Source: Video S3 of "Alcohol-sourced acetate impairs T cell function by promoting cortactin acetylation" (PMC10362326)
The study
The authors ask whether acetate, the main metabolite of alcohol, affects the T cell cytoskeleton, including the actin-binding protein cortactin, and T cell behaviour. They use mouse T cells, alcohol-fed mice and the human T cell leukaemia line Jurkat.

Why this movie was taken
To watch actin-rich protrusions at the cell edge live. Jurkat T cells express LifeAct-mScarlet-i, a short peptide that binds F-actin (shown in grey; brighter means more label). Cells were treated for 4 h with 5 mM sodium acetate or with medium alone (control), then placed in chamber slides with the chemokine CCL2 to induce polarization. Layout: top row control, bottom row acetate, 10 panels per row, one analysed cell per panel (n = 10 per treatment); some panels also show part of a neighbour. Spinning-disc microscope, 63x oil objective, one image about every 4 s for about 1 min; the printed clock runs from 00:00:00 to 00:01:03. Scale bar 10 µm.

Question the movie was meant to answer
Does acetate treatment affect how Jurkat T cells form lamellipodia over one minute, and if so, how?

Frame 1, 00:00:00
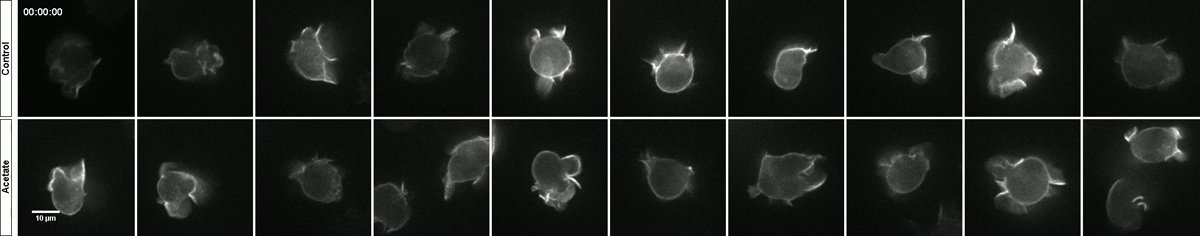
These Jurkat T cells are keeping an actin cortex under the membrane while pushing out actin-rich protrusions, and LifeAct reports both as a thin rim and brighter projections. In motile leukocytes generally, chemokine receptors signal through Gi proteins and Rac to WAVE and Arp2/3, which nucleate branched actin. Polymerization then pushes the membrane into lamellipodia, cortactin stabilizes the branches, and cofilin-driven disassembly recycles the subunits. Jurkat cells lack PTEN and SHIP, so their PI3K signalling is constitutively raised [PMC5941560], which probably favours ruffling even with little stimulation. Acetate can feed acetyl-CoA and so protein acetylation; in other work, mutations that mimic cortactin acetylation impaired its binding to F-actin [PMC13278358]. The experiment asks whether that kind of change alters lamellipodium formation.

Protrusions are already present in both treatments, so acetate has not abolished them. Many cells look asymmetric: the sixth control cell carries its projections on one side of a round body, while the opposite cortex is smooth and thin, consistent with early polarization. Its "spikes" may be filopodia or thin sheets cut edge-on by the optical section. Some acetate cells bear broad, curved folds, but control cells also vary widely. Total brightness differs from cell to cell, probably in part through reporter expression, so it cannot rank F-actin content. One time point also cannot show how fast protrusions form or retract.

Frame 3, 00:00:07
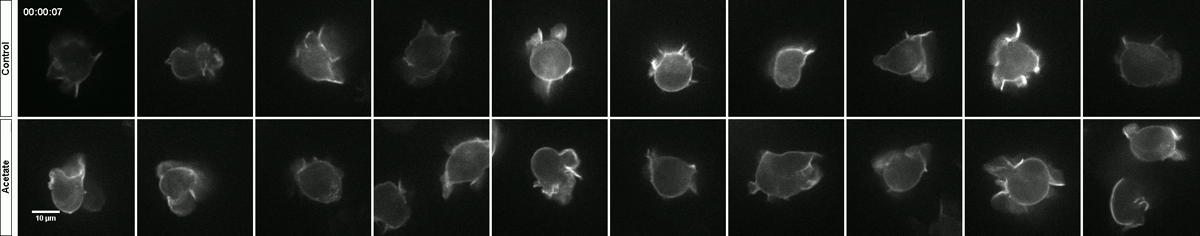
Within seven seconds the Jurkat cells in both treatments remodel their protrusions while their bodies and smooth cortex stay nearly fixed, so actin turnover is fast and local rather than cell-wide. In the ninth control cell, the broad folded sheet along one edge breaks down into shorter, separate projections, and the first control cell's lobed projection narrows to a thin spike. The fifth acetate cell reshapes its ruffled side: the sheet loses its lateral bulge and the curved blade beside it straightens. Such changes fit branched actin polymerizing at some edges while disassembly or folding removes others, though a sheet tilting through the optical section could look the same.

That acetate cell's rounded lobe keeps an actin-rich rim and becomes slightly more angular. It may be a bleb that has rebuilt its cortex, with myosin beginning to pull on it, but a curved ruffle is also possible. Beside the first acetate cell, where there had been only faint haze, a dim round lobe comes into view with almost no LifeAct rim, either newly pushed out or moving into the focal plane.

Both treatments therefore retain dynamic actin; this interval shows no consistent difference in rate.

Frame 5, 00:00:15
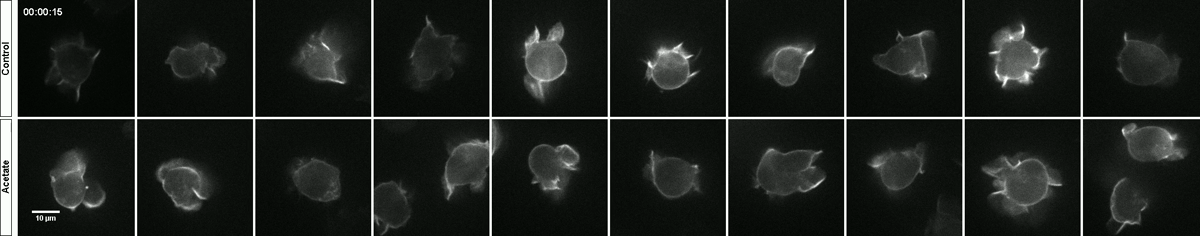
Actin-based protrusions in both treatments keep forming and being resorbed over seconds. In the fifth control cell, a small actin-rich patch on the cortex shrinks and then vanishes, leaving a smooth rim, as expected if local disassembly outpaces nucleation. Below that cell, the hazy fan beside the spike sharpens into a sheet joined to it, so this "spike" is probably a sheet's fold or edge rather than a filopodium. The fourth control cell extends a pointed projection while a neighbouring one fades.

In the first acetate cell, a dim round lobe gains a bright LifeAct rim within eight seconds. It could be a bleb rebuilding its cortex, but a large curved ruffle, or even a neighbour, entering the focal plane would look similar. The fifth acetate cell's lateral blade shortens and dims, while its lobe persists and shows internal folds, which favours a curved ruffle over my earlier bleb reading.

Acetate cells clearly still remodel large protrusions, but neither row is consistently faster.

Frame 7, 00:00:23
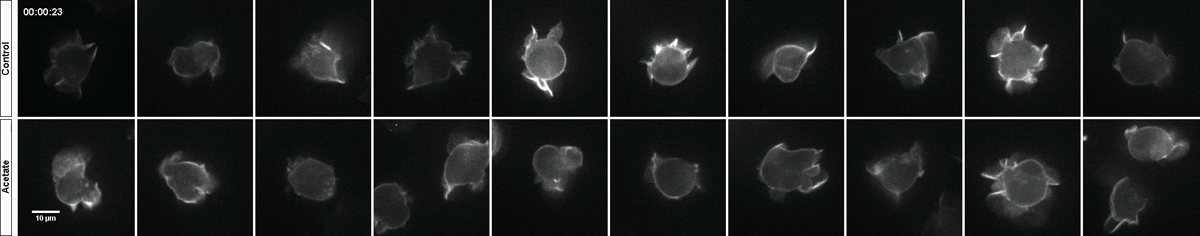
The Jurkat cells are now folding or resorbing some actin sheets while building others, so the edge is being redistributed rather than simply expanded. In the fifth control cell, the hazy lower sheet condenses into bright, narrow blades, which fits a lamella folding or tilting edge-on and supports the earlier sheet reading. In the sixth, the thin veil between two lateral spikes recedes toward the cortex while the spikes persist, suggesting stiffer actin bundles or folds within a sheet. The fourth control cell loses its tall projection and extends a branched one on another side, probably as nucleation shifts along the membrane.

In the first acetate cell, the smooth, rimmed lobe shrinks and crumples against the body. This makes a neighbour unlikely and fits either myosin-driven bleb retraction or a collapsing ruffle. The lower cell in the last acetate panel lengthens a looped, sheet-like protrusion. Acetate therefore blocks neither extension nor withdrawal here; a consistent treatment difference is still not evident.

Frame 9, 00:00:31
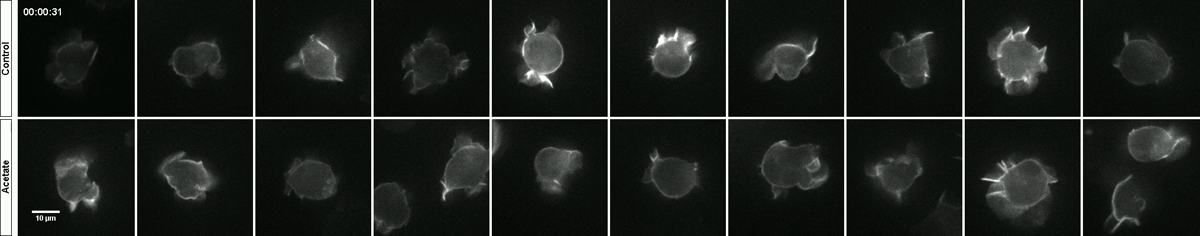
The sixth control cell is building a broad lamellipodium on one side while resorbing protrusions elsewhere, so its actin becomes more polarized. A faint LifeAct-positive veil appears between two of its spikes within four seconds, then fills in and brightens, as expected if Arp2/3 activity builds a branched sheet there, although a sheet tilting into focus could contribute. Meanwhile its lateral spike shortens to a cortical patch, a spike on the opposite flank disappears, and the far cortex stays smooth. Fine parallel spikes on that flank could be filopodia or ribs in a thin sheet. I earlier suggested that its lateral spikes were the more lasting structures; this one proves short-lived.

The fifth control cell's narrow blades give way to a shorter fan, so folding appears reversible.

Among acetate cells, the fifth loses its distinct lobe as it flattens into a tapered sheet against the body, which favours a ruffle, although its protrusions have been softening as if they are leaving the optical section. The ninth keeps its flank spikes while its hazy sheet, now about a third larger than at the start, gains LifeAct signal. Both treatments thus contain a cell expanding a sheet; one vigorous control cell does not establish a treatment difference.

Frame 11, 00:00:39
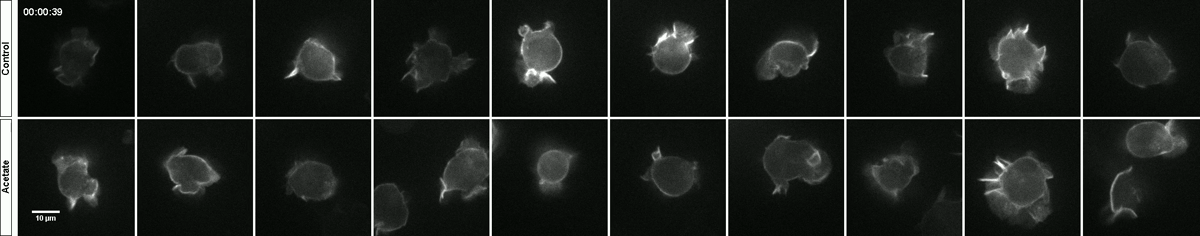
The fifth acetate cell withdraws almost its whole lateral sheet from the section and rounds up, while the ninth acetate cell packs more actin into a sheet it has already spread. In the fifth, the sheet narrows within four seconds and is then reduced to a small pointed remnant on a smooth, LifeAct-rimmed cortex. It loses about 5 µm in eight seconds, probably too fast for ordinary retrograde flow alone, so the sheet likely folds or collapses as its branched actin disassembles, perhaps helped by myosin. Tilting out of focus could also explain much of this, since the cell's other ruffles blur at the same time, and a new faint haze on the opposite side hints that another protrusion lies just outside the plane.

The ninth acetate cell's sheet gains LifeAct signal, ribs and folds with little change in its outer extent. This fits a lamellipodium that has stopped advancing and is ruffling, or one settling into the focal plane; its flank spikes persist and brighten.

The fifth control cell curls its fan into a cup-like ruffle. Across the body, one older projection rounds into a closed loop and another shortens and hooks over, so its protrusive activity is not confined to one front. Gain and loss still occur in both treatments.

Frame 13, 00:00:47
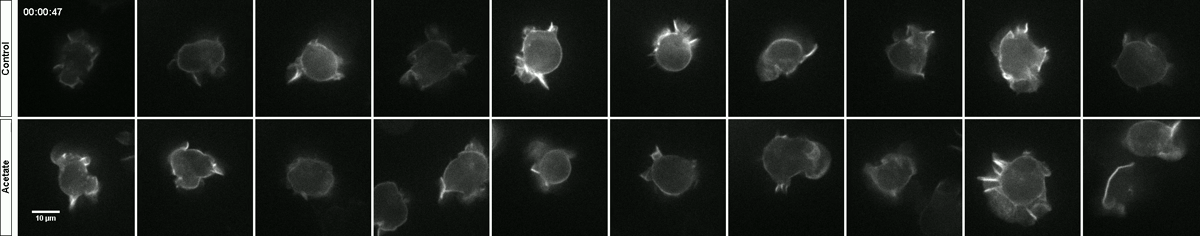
The fifth acetate cell shows protrusions on a new side within seconds of its withdrawal, so acetate has not exhausted its capacity to assemble or redeploy actin. A faint projection appears opposite the old pointed remnant within four seconds, then becomes a short, LifeAct-rich blade, while the remnant blurs. The blade is probably a small sheet seen edge-on or a bundled spike. Next to it, the haze gathers into a rounded, still unfocused lobe. This lobe lies across the body from the sheet that was lost, so it is more likely a separate protrusion growing or moving into the plane than the old sheet returning.

The fifth control cell opens its cup-like ruffle into a ribbed fan that spreads along the flank, while the neighbouring blade lengthens and narrows. The far cortex stays smooth, consistent with local nucleation and folding rather than cell-wide contraction.

In the lower cell of the last acetate panel, the curved edge straightens as its foot blurs out of the section. The ninth acetate cell keeps its spikes and a broad sheet that has begun to shrink slightly. Protrusion lifetimes vary widely within the acetate row, and a treatment effect cannot be read from these examples.

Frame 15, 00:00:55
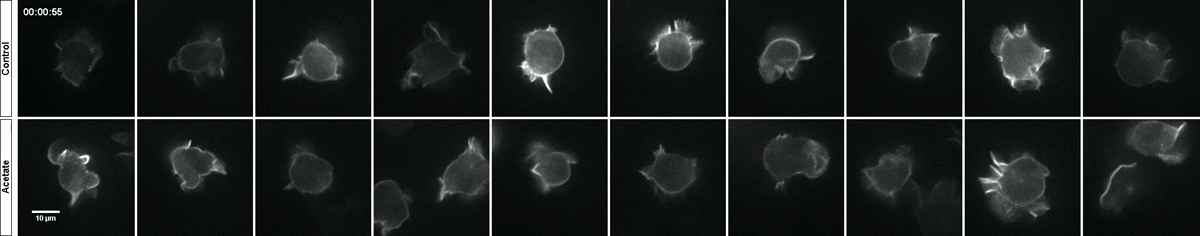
The fifth control cell now gathers in the fan it had just spread, so its lamellipodium lasts only seconds. The ribbed sheet narrows within four seconds, then crumples into a compact, LifeAct-rich ruffle against the flank. This fits stalled Arp2/3-driven growth, with folding and retrograde flow packing the actin together; the compact bright signal need not mean new polymer. The neighbouring tapered blade outlasts the fan, so it may be a tightly folded or bundled structure, although its persistence alone does not reveal how fast its actin turns over.

The ninth acetate cell draws its sheet in more gradually: the footprint shrinks by roughly a tenth and its middle part dims, leaving smaller folds at one end, while the bright flank spikes persist. Some of the sheet may have left the focal plane. The first acetate cell tightens a ruffle into a bright loop beside a round lobe whose thin rim has just sharpened, while the fourth control cell extends a thin looped projection.

Sheets thus recede beside longer-lived spikes in both treatments, which argues against acetate simply freezing sheets in place.

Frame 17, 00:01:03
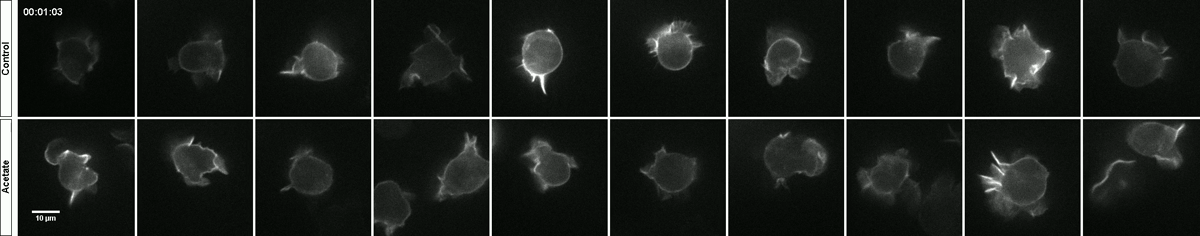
The fifth control cell finishes resorbing its collapsed lamellipodium: the crumpled ruffle thins within four seconds, leaving a largely smooth LifeAct-rimmed cortex with a short spike. This loss of signal suggests that actin disassembly follows folding, though some of the ruffle may have left focus. The tapered blade persists. In the ninth control cell, folds at one side of its lower edge compact into a bright looped patch on the adjacent flank. The dim tenth control cell brightens the edges of a folded ruffle, so a weak label does not mean a quiet cell.

In the fifth acetate cell, the unfocused lobe sharpens into a rimmed, ruffled sheet continuous with the body, showing that it is the cell's own protrusion; assembly and movement into the focal plane could both contribute. The fourth acetate cell's tuft opens into two prongs, probably ribs left as the veil between them thins or tilts.

Over one minute, acetate cells still form, fold and lose lamellipodia, with no consistent visible difference from controls. A subtler effect of acetate, for example through cortactin acetylation, would need measured protrusion frequency, area and lifetime.

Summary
Jurkat T cells keep a thin actin cortex around a fairly stable body while local protrusions turn over in seconds. In leukocytes generally, Rac, WAVE and Arp2/3 build branched sheets, and disassembly and myosin remove them. LifeAct shows only where F-actin goes, not which of these proteins acts.

Both treatments start with protrusions (00:00:00) and reshape them by 00:00:07, when a dim lobe emerges beside the first acetate cell. It gains a rim by 00:00:15 and crumples by 00:00:23. By 00:00:31 the sixth control cell builds a broad sheet on one side while losing spikes elsewhere, and the ninth acetate cell has widened its sheet by about a third. The fifth acetate cell loses its lateral sheet around 00:00:39, then shows a new blade and rimmed lobe across the body (00:00:47 to 00:01:03); its ruffles blur in between, so focus may exaggerate both changes. The fifth control cell spreads a fan at 00:00:47 and has lost most of it by 00:01:03. Some blades and spikes outlast neighbouring sheets, but persistence alone does not prove slower actin turnover.

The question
The movie answers partly. Acetate does not abolish lamellipodium-like protrusions or freeze them. The fifth acetate cell loses one sheet and shows another (00:00:31 to 00:01:03), and the ninth spreads a broad one by 00:00:31, then draws it back to about its starting extent.

Whether acetate makes lamellipodia fewer, smaller or shorter-lived is not settled. Aligned outlines exchange about 4% of their area per 4 s in both rows (medians). A stricter outline puts acetate cells lower (about 4% against 5%) and smoother in shape, a possible reduction, but the ranges overlap and the gap shrinks or vanishes with looser outlines. Single cells mislead: the third acetate cell looks smooth at 00:00:31 but began ruffled and later grows a spike, and the dim tenth control cell loses a broad sheet by 00:00:31 and then folds up a new ruffle. With ten cells per row, one optical section and uneven label, blinded counts, areas and lifetimes are needed.

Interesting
1. The ninth acetate cell gathers bright spikes on one flank, mostly between 00:00:11 and 00:00:47. The flank's footprint barely changes at first as a hazy flap there gives way to ridges, and the larger sheet nearby is still growing until 00:00:31. So the spikes are not simply that larger sheet being used up; the flap may be folding into ribs or its actin bundling. Volumetric imaging with fascin and Arp2/3 markers, plus CK-666, would distinguish them.

2. Rounded, rimmed lobes appear in the first, fifth and seventh acetate cells, with similar lobes in some controls (the second and eighth at 00:00:00). They could be blebs or cup-shaped ruffles that take up fluid. The first acetate cell's lobe is dim before it gains a rim, as a bleb would be, but entry into focus would look similar. I have low confidence in either, or in a link to acetate. A membrane marker, dextran uptake and myosin or Arp2/3 inhibition would test this.

3. The lower cell in the last acetate panel ends as a long, wavy LifeAct line (00:00:39 to 00:01:03). The line was one edge of the cell from the start and dims only modestly while the body signal more than halves. This is probably a sheet or cortex seen edge-on as the body leaves focus; a thin tether is unlikely. I am moderately sure of the focus explanation. Fast z-stacks with a membrane dye would decide.

